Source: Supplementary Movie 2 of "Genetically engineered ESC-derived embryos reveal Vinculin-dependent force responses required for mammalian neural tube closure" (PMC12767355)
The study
The authors inject gene-edited mouse embryonic stem cells into early host embryos, giving embryos derived almost entirely from the injected cells. They use these to study how Vinculin, a protein linking cell junctions to actin, affects cells of the cranial neural plate.

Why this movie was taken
It is part of live imaging of cell behaviour in the lateral midbrain, comparing control embryos with embryos lacking Vinculin. This one is a Vinculin-null embryo, cultured live and mounted immediately before or during early neural fold elevation (2–5 somites). GFP-Plekha7 marks adherens junctions and appears dark on a light background, outlining the apical surfaces of cells. Single panel, maximum intensity projection of a confocal stack, anterior up. One frame every 6 min for 3 h (clock printed, 0–180 min). Scale bar 10 µm.

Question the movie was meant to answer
How do cell outlines, junctional signal and cell behaviours in this epithelium change, or not, over three hours without Vinculin?

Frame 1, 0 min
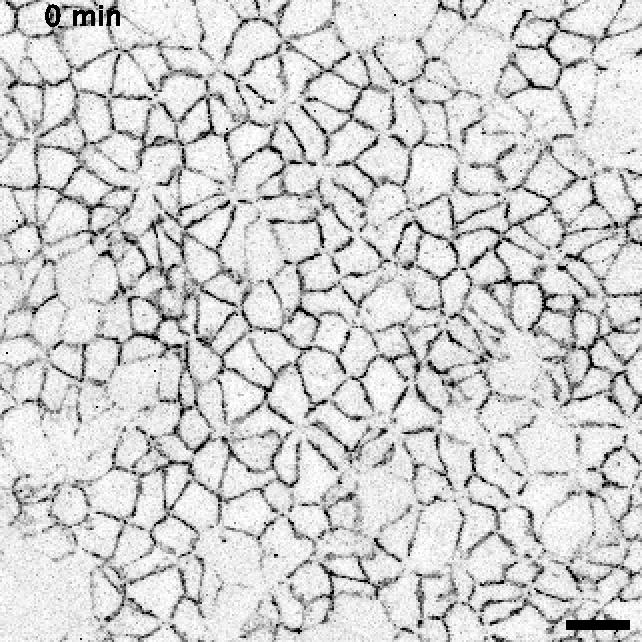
The lateral midbrain neural plate is a pseudostratified epithelium whose cells are bound near their apical ends by belts of cadherin and catenins. Actomyosin pulls on these belts; in the normal cranial plate, lateral cells shrink their apical surfaces, which drives the folds to elevate [PMC7655103]. From other work, tension opens α-catenin, which recruits Vinculin and strengthens the link to actin [PMC5785519]. Plekha7 joins the belt through p120-catenin, so GFP-Plekha7 reports where junctions persist while the tissue pulls on them without Vinculin.

At the start the epithelium still holds together: most cells keep polygonal junctions along their sides, so Vinculin is not needed to build this network. Apical sizes are very mixed, with many surfaces about 5 µm across beside a few near 10 µm; some large rounded ones may be cells in or near mitosis, which have the widest apical surfaces in early mouse midbrain [PMC10570144]. Where several cells meet, junctions converge like spokes, yet Plekha7 stops short of the centre, leaving pale hubs, and some ordinary vertices are interrupted too. In the control embryo's movie the same marker fills the vertices and is often strongest there, so Plekha7 does not simply avoid them. Belts may be detaching where pulling forces converge. Wider blank patches, edged by frayed junctions, are less clear: contacts may be weak there, or the surface may lie outside the stack, as is likely in the blank corners.

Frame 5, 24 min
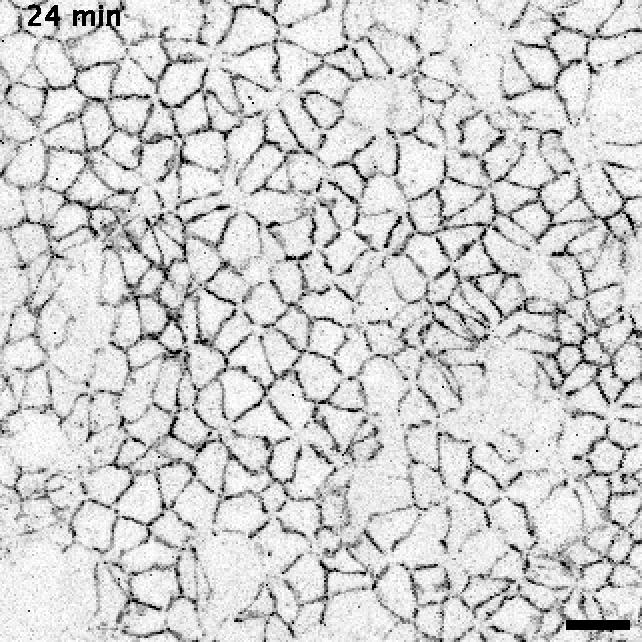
Without Vinculin, most of the epithelium keeps its junctions for these 24 minutes, while a few weak spots grow. Many cells hold the same neighbours, and several pale hubs persist among the same cells, so the hubs are stable features rather than flicker. Beside the crowded lateral cells, two blank areas merge into one roughly 15 µm across as the faint Plekha7-marked junctions between them fade, mostly after 12 min. Cells along its edge stay as narrow wedges pointing into it, as if pulled or squeezed toward that point. A nearby hub also opens into a pale gap.

Junctions may be giving way where several cells pull together, but faint outlines inside the large patch suggest that some cell surface remains there. A large dividing cell or a dip out of the stack could look similar. Near the anterior edge, two neighbouring cells lose the border between them: a strong junction at 0 min fades from 6 min to a diffuse trace by 24, so their apices now read as one rounded pale surface about 12 by 9 µm. One cell may be rounding for mitosis and tilting the shared junction, or the contact itself may be weakening.

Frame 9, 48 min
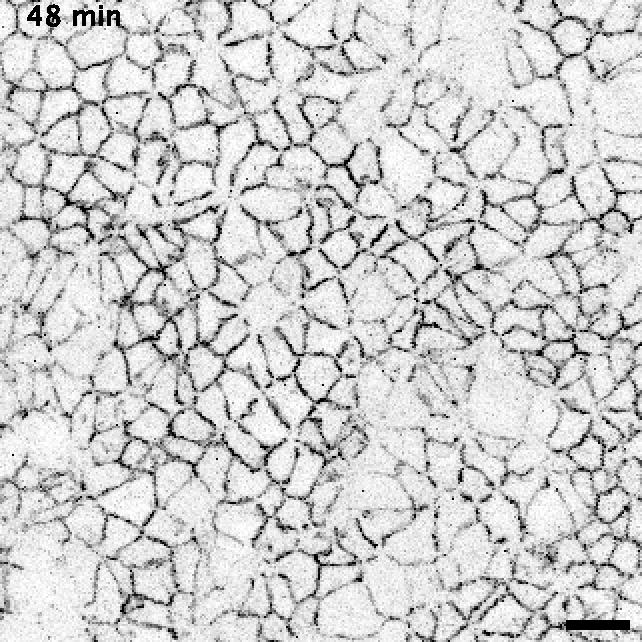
Without Vinculin, junctions here are unstable but not simply lost. The hub that had opened into a pale gap refills: cells around it meet again from about 36 min, and by 48 min thin Plekha7-marked junctions cross most of it. The large patch also shrinks to a rounder pale surface about 10 µm wide, as faint outlines return around it. The earlier reading of spreading junction failure is therefore weakened; these areas probably include large cells with weak junctional signal, or apical surface that had left the stack.

New weak areas appear meanwhile. In mid-field, a polygonal cell loses most of its outline by 42 min, leaving a pale patch ringed by converging junctions. It may be rounding for mitosis, or its contacts may be giving way.

The narrow wedge cells keep pointing at the same hub, suggesting sustained pull there. Near the anterior edge, part of the border between the two joined cells returns at 42 to 48 min and marks off the smaller cell again, so the lost border could come back within about 20 min. The larger cell meanwhile stays pale and its outline becomes open. The returning line lies close to the old border, so it is more likely the same contact than a new division wall.

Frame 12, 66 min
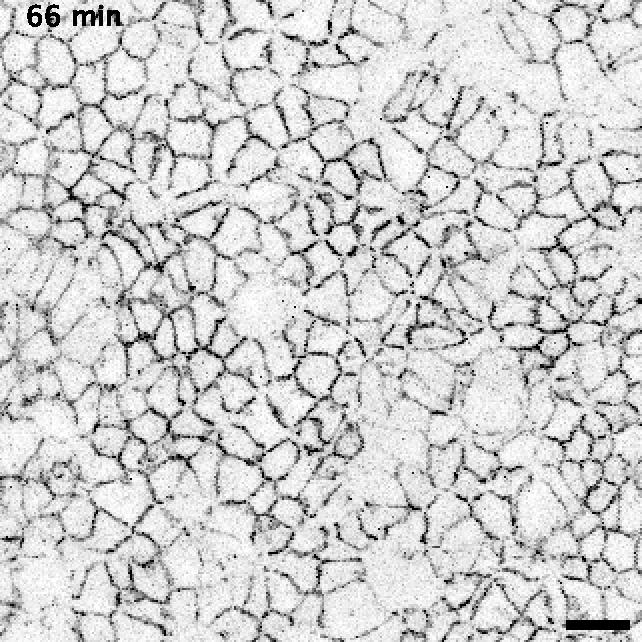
Without Vinculin, the epithelium keeps remodelling around a few weak spots rather than coming apart. The mid-field cell that lost its outline does not recover it: its pale surface clears by 54 min and remains a rounded area about 10 µm wide, with neighbouring junctions ending at its rim. Mitotic rounding would fit, but no daughter pair has appeared after more than 20 min, so a local loss of contact stays possible. Posteriorly, a large outlined cell fades by 54 min, and a new blank patch opens nearby at 60 to 66 min.

The large surface beside the wedge hub persists at about 10 µm inside a thin, nearly complete Plekha7 outline. This supports a large cell with sparse junctions over a hole. Next to it, narrow cells broaden their apical faces, so apical narrowing here is reversible.

Wedge cells still converge on the same hub, and most surrounding cells keep their contacts, so defects remain local. Whether Vinculin loss causes them needs the control.

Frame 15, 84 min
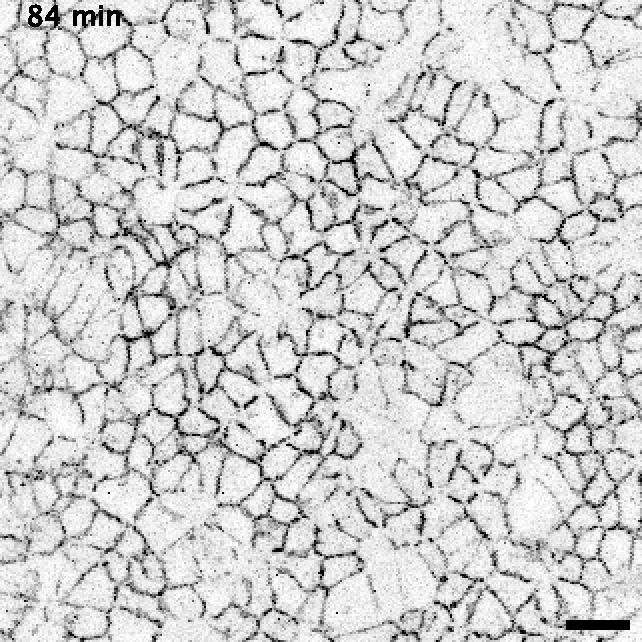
Without Vinculin, cells rebuild junctions across surfaces that had gone blank, so these openings look transient. The mid-field patch stays clear until 72 min. By 78 min faint Plekha7 lines enter it, and by 84 min thin junctions converge on a much smaller pale hub. A posterior patch refills over the same 12 min with fine, nearly parallel outlines, and one near the posterior corner gains spokes meeting at a point. The last note's view that the mid-field cell was not recovering was premature.

An opening of roughly 40 min would suit mitosis, but several junctions meeting at a hub, rather than a clear daughter pair, fits neighbours closing in on a weak spot better. Tissue moving back into the stack also remains possible.

Anterior to the mid-field patch, a rosette already recognisable at 24 min keeps its arrangement, with Plekha7 still missing at its centre. Cells have thus stayed gathered around one incompletely marked vertex for about an hour, so a gap there does not make the group come apart. A nearby cell stays pale and rounded, open toward that rosette's elongated cells, while a posterior cell clears and rounds by 84 min. Weak spots therefore turn over while the network holds.

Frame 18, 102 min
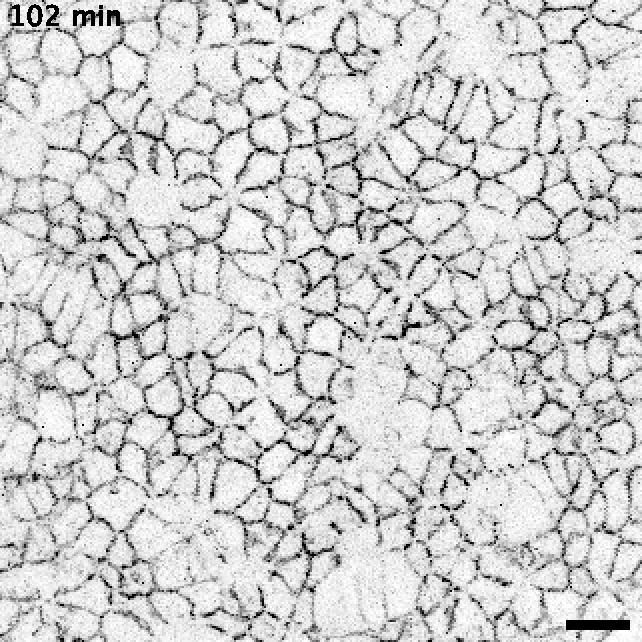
Without Vinculin, weak spots keep moving through the network: one closes while others open, and most cells stay joined. The mid-field patch tightens to a small pale hub with neighbouring junctions converging on it, supporting the view that cells can close such gaps. The rosette anterior to it persists, so rosettes outlast many openings. The rounded cell beside that rosette expands to about 9 µm, mostly by 96 min.

Beside the closing hub, elongated cells lose their outlines, leaving a rounded pale surface nearly 10 µm across by 102 min. Farther posterior, a faintly outlined region also clears. These could be mitotic cells, fading junctions or surface leaving the stack.

The posterior cell that had rounded by 84 min loses the border it shares with one neighbour, which thins at 90 and is nearly gone by 102. The two apices now read as one pale surface about 13 µm across, among the widest in the field. The rounded cell may be in mitosis and overlapping its neighbour, or their contact may be weakening; no daughter pair appears. Without the control, this turnover cannot be assigned to Vinculin loss.

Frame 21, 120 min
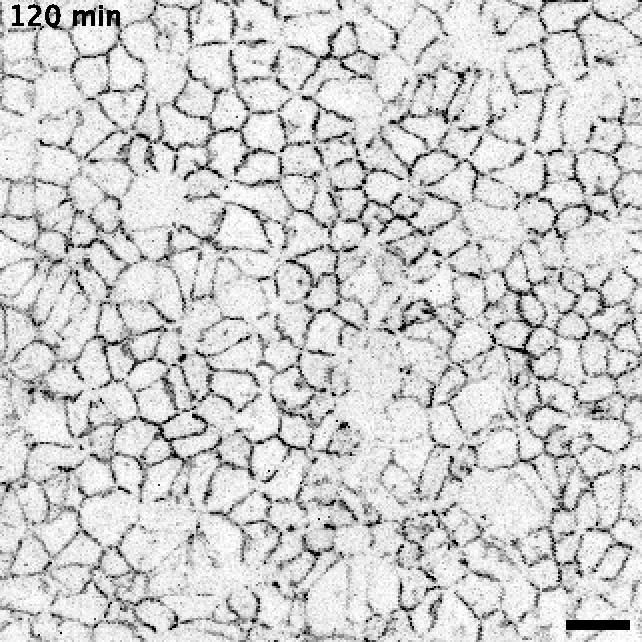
Without Vinculin, cells close one weak spot while another grows, so apical surface seems to be redistributed between neighbours rather than steadily lost. Posterior to the rosette, a pale surface roughly 10 µm across stays open through 108 min, contracts by 114, and by 120 is a small hub where Plekha7-marked junctions meet. As it closes, the cell just anterior to it spreads into a dome about 10 µm wide, and the thin cells on its other side broaden. Neighbours are probably taking over the freed space, though tissue tilting into the stack could add to this.

The pale surface beside the rosette does the opposite. It widens to about 10 µm, its far edge opens toward the rosette by 120 min, and junctions end radially at its rim. It shows no daughter pair, but a wide pale apex alone cannot rule out a slow mitosis. The rosette's sharp star, present until 114 min, loosens at the same time, after about 90 min of stability.

Posteriorly, the two cells that lost their shared border stay joined in outline as a pale surface roughly 14 by 11 µm, although their outer border remains. A contact can therefore go unmarked without the cells around it separating. Most other junctions hold.

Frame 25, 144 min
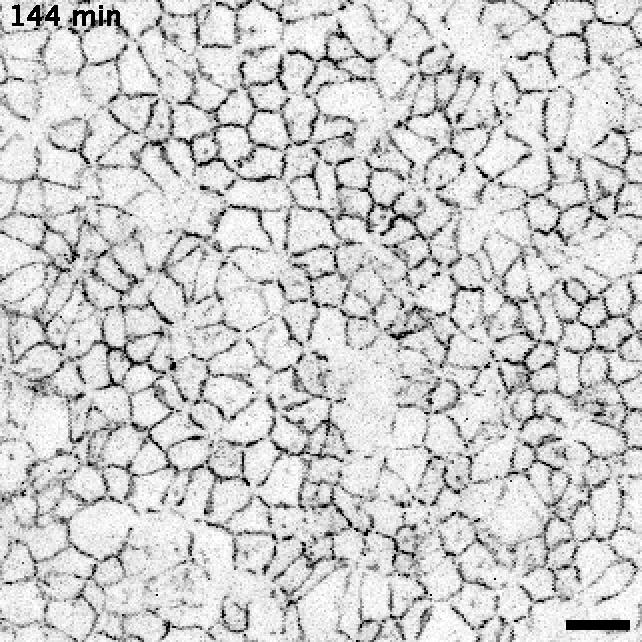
Without Vinculin, cells again close a wide opening quickly. The pale surface beside the rosette, which had seemed to be failing, stays round and more than 10 µm wide through 132 min. Faint Plekha7-marked junctions then enter it from one side by 138, and by 144 elongated cells meet at a much smaller pale hub. This long open phase and roughly 12 min closure resemble earlier patches, suggesting neighbours can regain the space, although mitotic exit or surface returning to the stack remains possible. The rosette's neighbours still converge, so its loosening was only partial.

Posteriorly, two strongly outlined elongated cells remodel: the closed end of one opens after 132 min, and by 144 several cells meet around a new hub lacking Plekha7. Contacts are probably being exchanged there or weakening at a multicellular vertex. Closer to the posterior edge, a large cell keeps a smooth oval outline about 10 µm long without dividing. The central pale patch persists, so not every weak spot turns over at the same pace.

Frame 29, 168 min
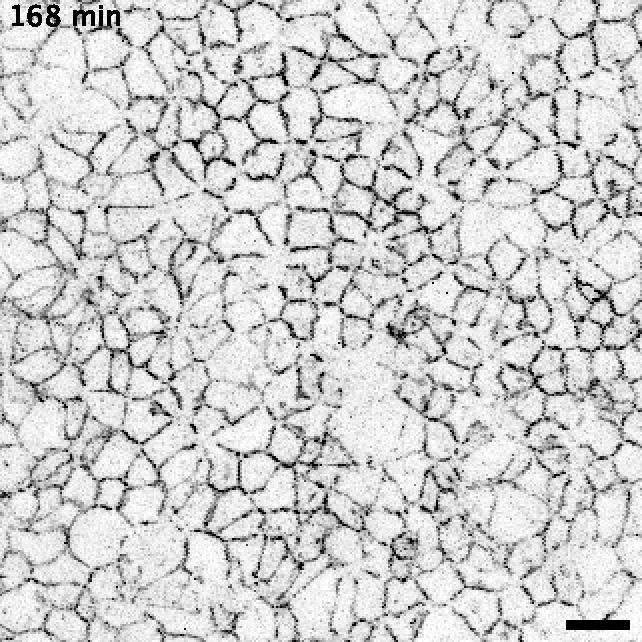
Without Vinculin, cells can rebuild a lost border and still shrink an apical surface. Posteriorly, two cells had shared one wide pale surface; a thin Plekha7-marked line, only a stub at its anterior edge at 144 min, spans it by 156 to 162 and persists at 168, leaving surfaces about 6 and 9 µm wide. The two resemble the unequal pair present before their border faded, so the old contact has probably returned after roughly 50 min. A new division wall would look similar and is not excluded.

In the lateral cluster of small cells, an oval surface about 4 µm across becomes angular by 156 min and collapses to a sliver by 168, its junctions crowding into a dense knot. This looks like apical constriction, so Vinculin is probably not essential for every such contraction; a cell leaving the epithelium could look similar.

Nearby, a ragged opening wider than 10 µm gains a thin, nearly continuous anterior junction by 162 min. The cell at its posterior rim becomes a complete diamond, so the opening looks more like a bounded, expanded surface than torn tissue. Toward the posterior edge, the large oval cell rounds to about 9 µm without halving; it may be preparing to divide.

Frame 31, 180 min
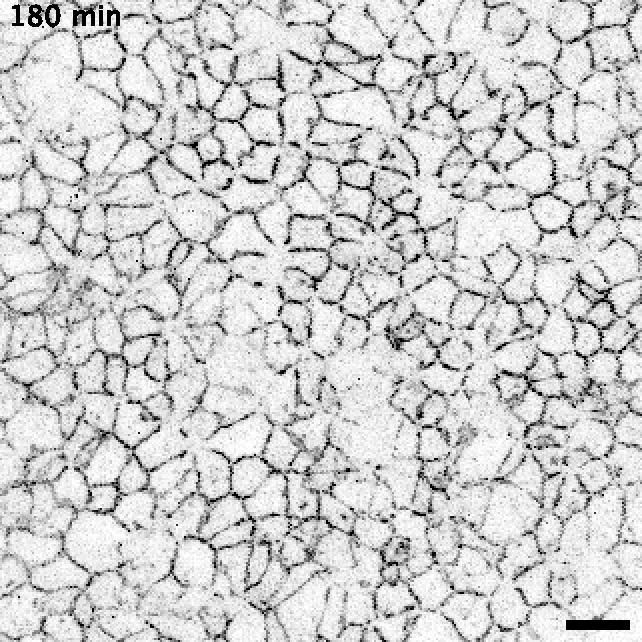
Three hours without Vinculin leave this epithelium remodelling but still joined. Posteriorly, the large oval cell loses its near-circular shape by 180 min, spreading sideways as its border with the adjoining patch becomes faint. It forms no daughter pair, which weakens my suggestion that it was preparing to divide. A neighbouring cell instead closes its Plekha7-marked outline into a smooth oval about 6 µm wide.

Next to the central patch, a faintly outlined cell loses more of its border and its pale surface widens, while faint junctions appear along the central patch's flank. Contacts are probably weakening on one side as they return on the other, though shifting tissue depth could contribute. The lateral sliver stays narrow, so its constriction was not a brief fluctuation.

Across the movie, openings repeatedly close and most junctions persist. Vinculin is therefore not required to keep the whole sheet together here; whether its absence makes openings more frequent or longer needs the control.

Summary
The midbrain neural plate is held together near its apical surface by cadherin belts, on which actomyosin pulls. Vinculin normally reinforces their link to actin under tension. Here GFP-Plekha7 shows where belts persist without it.

At 0 min most cells already have junctions along their sides, but apical sizes are mixed and Plekha7 is missing from many points where cells meet. By 24 min two blank areas merge into a patch about 15 µm across; by 48 min it shrinks as outlines return. A rosette with an unmarked centre lasts from about 24 to 114 min. A mid-field cell loses its outline by 42 min, and neighbouring junctions close in on its patch from 78 to 102 min. Two posterior cells lose their shared border by 102 min, read as one surface about 14 µm wide, and are separated again by 156 to 162 min. The opening beside the rosette reaches about 10 µm by 120 min and closes to a small hub between 132 and 144 min. A lateral apical surface collapses by 168 min and stays narrow. The central pale patch persists late. Openings probably mix weakened contacts, large or dividing cells and surface leaving the stack; no division is proven.

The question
Partly answered. Without Vinculin, cell outlines change continually: surfaces expand, narrow and regain borders, while most of the network persists (0, 48, 102, 144 and 180 min). Junctional Plekha7 is strong along many edges but interrupted at vertices. In the control movie vertices are filled and often the brightest points, so the gaps are the clearest difference; in the more severely affected null embryo of Movie 3 many vertices are filled, so it varies. Openings are not unique to the mutant: in the control, a wide pale surface with a fading internal border refills with cells by about 54 min. Blank area falls over time here and in the control but rises in Movie 3. A central region of this sheet contracts about 7% in the image plane by 90 min and is back near its starting area at 180, against about 15% net loss in the control. Overall, however, Movie 3 contracts at least as much as the control, so weak contraction cannot be assigned to Vinculin loss. One embryo per movie, different regions, tissue tilt and changing depth limit all these comparisons.

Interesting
First, Plekha7 stops short of vertices, including a rosette that holds for about 90 min. Since the control marker fills vertices, belts may detach there where forces converge; other contacts must still hold the cells. I am fairly confident of the gaps, less of the cause. A membrane marker, α-catenin and tricellulin in both genotypes, then laser cuts of nearby junctions, would test this.

Second, borders between neighbours fade and return, after about 20 min anteriorly (6–48 min) and about 50 min posteriorly (96–162 min), and several patches close within about 12 min. This could be contact repair, mitotic overlap or tissue returning to the stack. Mitotic midbrain cells normally have wide apices [PMC10570144], fly pseudostratified cells lower E-cadherin as they round [PMC7132200], and Vinculin knockdown in chick neural tube delays entry into mitosis [PMC10609122], so slow or unusual mitosis deserves a test. Membrane, nuclear and myosin reporters in deeper stacks would separate these.

Third, some small cells late in the movie, as at 144 and 180 min, have diffuse Plekha7 signal inside their outlines. They may be constricting or leaving the epithelium, with junctions folding inward; tilted junctions in the projection could look the same. My confidence is low. Three-dimensional tracking with apical myosin and a cell-death reporter would test this.

